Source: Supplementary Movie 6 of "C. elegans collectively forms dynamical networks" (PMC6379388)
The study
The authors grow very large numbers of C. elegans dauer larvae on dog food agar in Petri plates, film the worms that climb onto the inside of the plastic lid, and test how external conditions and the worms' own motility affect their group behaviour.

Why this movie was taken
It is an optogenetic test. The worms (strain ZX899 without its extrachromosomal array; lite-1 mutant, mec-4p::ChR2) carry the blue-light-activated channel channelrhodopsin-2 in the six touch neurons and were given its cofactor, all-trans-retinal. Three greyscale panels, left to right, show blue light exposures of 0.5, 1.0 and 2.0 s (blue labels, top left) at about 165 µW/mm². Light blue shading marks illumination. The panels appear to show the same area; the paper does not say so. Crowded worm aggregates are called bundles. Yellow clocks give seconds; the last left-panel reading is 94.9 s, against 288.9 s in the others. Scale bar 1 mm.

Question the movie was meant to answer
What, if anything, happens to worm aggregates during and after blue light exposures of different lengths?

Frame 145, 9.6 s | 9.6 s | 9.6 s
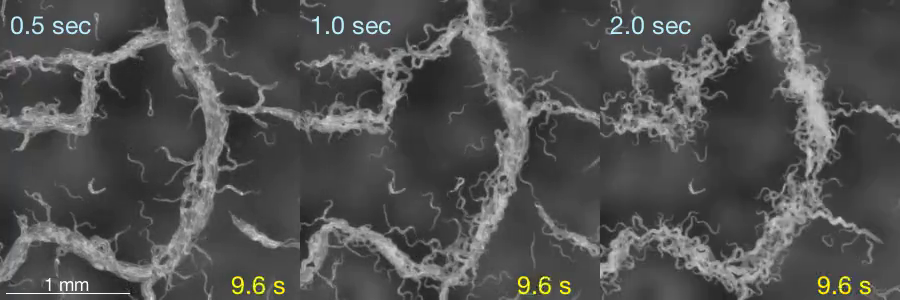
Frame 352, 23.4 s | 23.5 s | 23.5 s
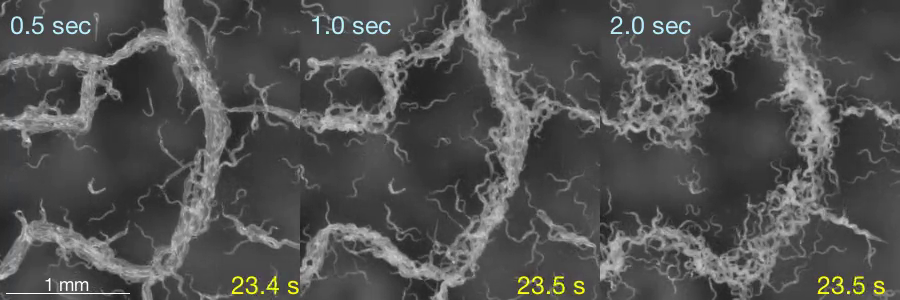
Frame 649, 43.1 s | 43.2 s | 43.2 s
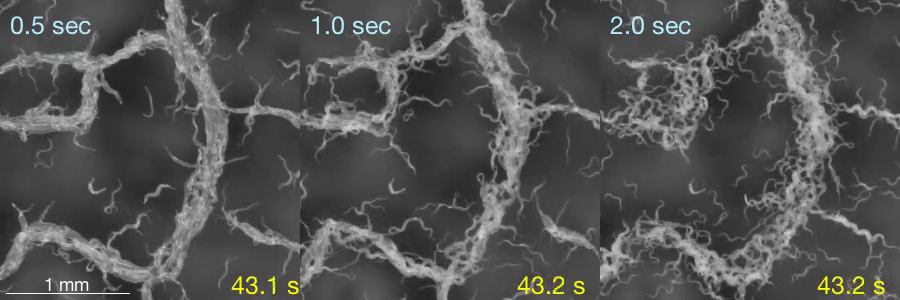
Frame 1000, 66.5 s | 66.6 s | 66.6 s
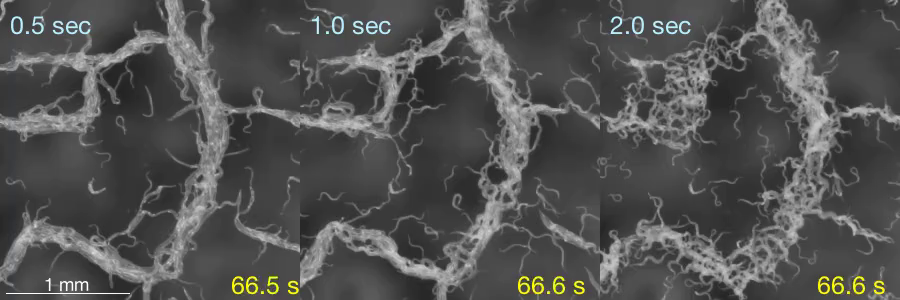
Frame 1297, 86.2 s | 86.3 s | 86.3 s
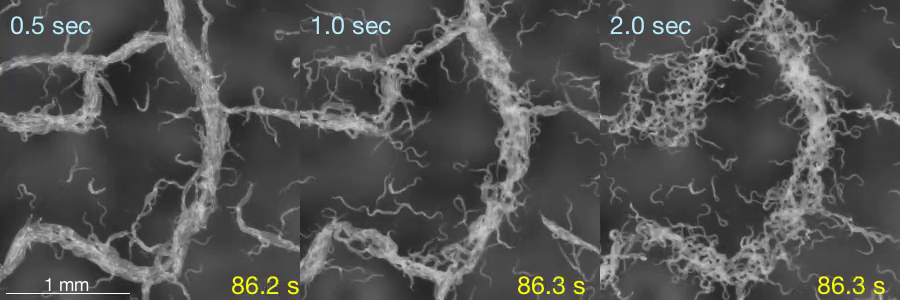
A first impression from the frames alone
A 2 s drive of the touch neurons is followed by dispersal that keeps growing for about 280 s without relaxing. Frames: the bundle is only slightly loosened at 9.6 s, yet mesh, loops and lone worms keep increasing through 124, 177 and 255 s, and no bundle has reformed at 288.9 s. Knowledge: channelrhodopsin closes within tens of milliseconds, and a touch-evoked reversal lasts seconds. Inference: the light may only trigger a state that sustains itself. Either arousal is long-lasting, or roused worms bump neighbours and re-excite their touch neurons, giving a contagious activity that a cohesive group would amplify. The looser, more active 1.0 s aggregate largely returns, which would fit a threshold between recovery and self-sustained dispersal.

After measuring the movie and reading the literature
Worm bundles keep dispersing after movement calms
In one filmed trial, a crowd of worms given a 2-second light pulse to their touch neurons kept spreading out for almost five minutes, although an image-based estimate of their extra movement faded within about two minutes.

Worm bundles are held together by alignment and by water films, and some members stand still. The first reader noticed that after a 2 s drive of the touch neurons the network disperses for almost five minutes, and suggested lasting arousal or contagious activity.

The dispersal is real in the only 2.0 s trial shown. Coarse contrast falls from 25.6 to 17.2 and empty area from 0.45 to 0.14, with no recovery by 289 s, while the 1.0 s trial ends tighter than it began. It is not steady: fast loosening to about 40 s, a plateau until about 100 s, then a larger decline. Mean brightness after the flash is stable, so redistribution is likelier than influx.

What would settle the cause is missing: unlit ATR recordings, randomised flashes and reliable tracks. The no-ATR control ends about 65 s after its 2 s flash, before the second step would appear. The 2.0 s trial starts almost where the 1.0 s trial ended (correlation 0.90), so duration is confounded with order and accumulated dose.

Whole-field change stays high to the end, as a self-sustained state would predict. But loosely packed worms always change the image faster, and more of the field becomes loose. Compared with pre-flash turnover at the same local density, the excess is about 40% at 10-20 s, about 10% at 40-95 s and gone from about 120-150 s, at three thresholds. At the end, turnover at matched density is almost the same as in the 1.0 s panel, which was tightening. That argues against contagion and fits a touch-evoked arousal of a minute or two, as reported for single worms and raised by a referee.

Several measurements disagree. Sparse-region decorrelation stays about 40% raised, the few isolated tracks are faster late than before the flash, and the 7 s baseline was probably already raised by earlier flashes. Modest lasting arousal is therefore not excluded.

The later spreading may reflect lost cohesion, but this is inference. In Movie 7, with a larger nominal dose, the worms calmed and built a new network, so sustained dispersal did not repeat. Only its left third clearly loosened again, in darkness, with a small rise in turnover. Environmental drift explains that equally well.

The paper already states that 2 s disperses aggregates and that shorter flashes allow recovery; the authors could not quantify the collapse. The two-step course and density-matched comparison are additions from one trial. Next: randomised single flashes on fresh plates, equal-length unlit and no-ATR recordings under monitored humidity, and sparse marked worms tracked throughout.

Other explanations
A. Contact contagion: ~8%. For: whole-field change stays high. Against: predicts lasting excess where crowded, but dense turnover falls 0.223 -> 0.111, below its pre-flash 0.131; Movie 7, ~5 times the nominal dose (my arithmetic: ~1,700 against 330 uJ/mm2), relaxes (decorrelation 0.152 -> 0.018, start 0.105). Not directly tested; a brief contribution is possible. B. Arousal alone lasting ~280 s: ~20%. For: raw frame change, sparse decorrelation, late tracks above their own baseline. Against: excess vanishes at matched density. C. Environmental drift (humidity, temperature, plate age) as a contributor to the second step: ~30%, overlapping the best account. For: two-step course; local late loosening in Movie 7; no unlit ATR control; Movie 8 ends before the second step would begin and shows thicker, calmer bundles at a different magnification. Against: the 1.0 s panel tightened over the same length of time. D. Cumulative dose: 1.0 s end resembles 2.0 s start (correlation 0.90; 0.80 start to start; 0.93 for frames 30 s apart), so the 2.0 s flash very probably followed the 1.0 s flash on the same worms; duration and order are confounded. E. Influx or codec artefact: unlikely.

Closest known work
Nearest: PMC6379388 (source, opened): same dispersal after 2 s and recovery after 1 s; left as new are only the two-step time course and the density-matched comparison, from one trial. PMC6162336 (Chew 2018, opened at passages): tap raises speed for up to 120 s via FLP-20 from touch neurons; same lasting arousal, but individual worms after taps, not bundled dauers. PMC13252393 (2026 preprint, opened at passages): in its model a roaming-to-dwelling switch stabilises networks and roaming-only fronts fragment; compatible, no light test seen. PMC12665682 (review, opened at passages): describes the source's model; no contagion result seen. PMC5120884, PMC6522220, PMC7202895: abstracts only, in search results.

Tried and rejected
Raw frame difference as evidence of persistent activity: rejected, because it rises as worms spread into looser regions. Net influx: no later rise in mean brightness. A spreading front in density-change maps: none evident, changes are patchy. Isolated-worm tracking: too few and too biased to decide, though late speed lies above its own baseline. The first full measurement script returned no output and was rewritten as a check.

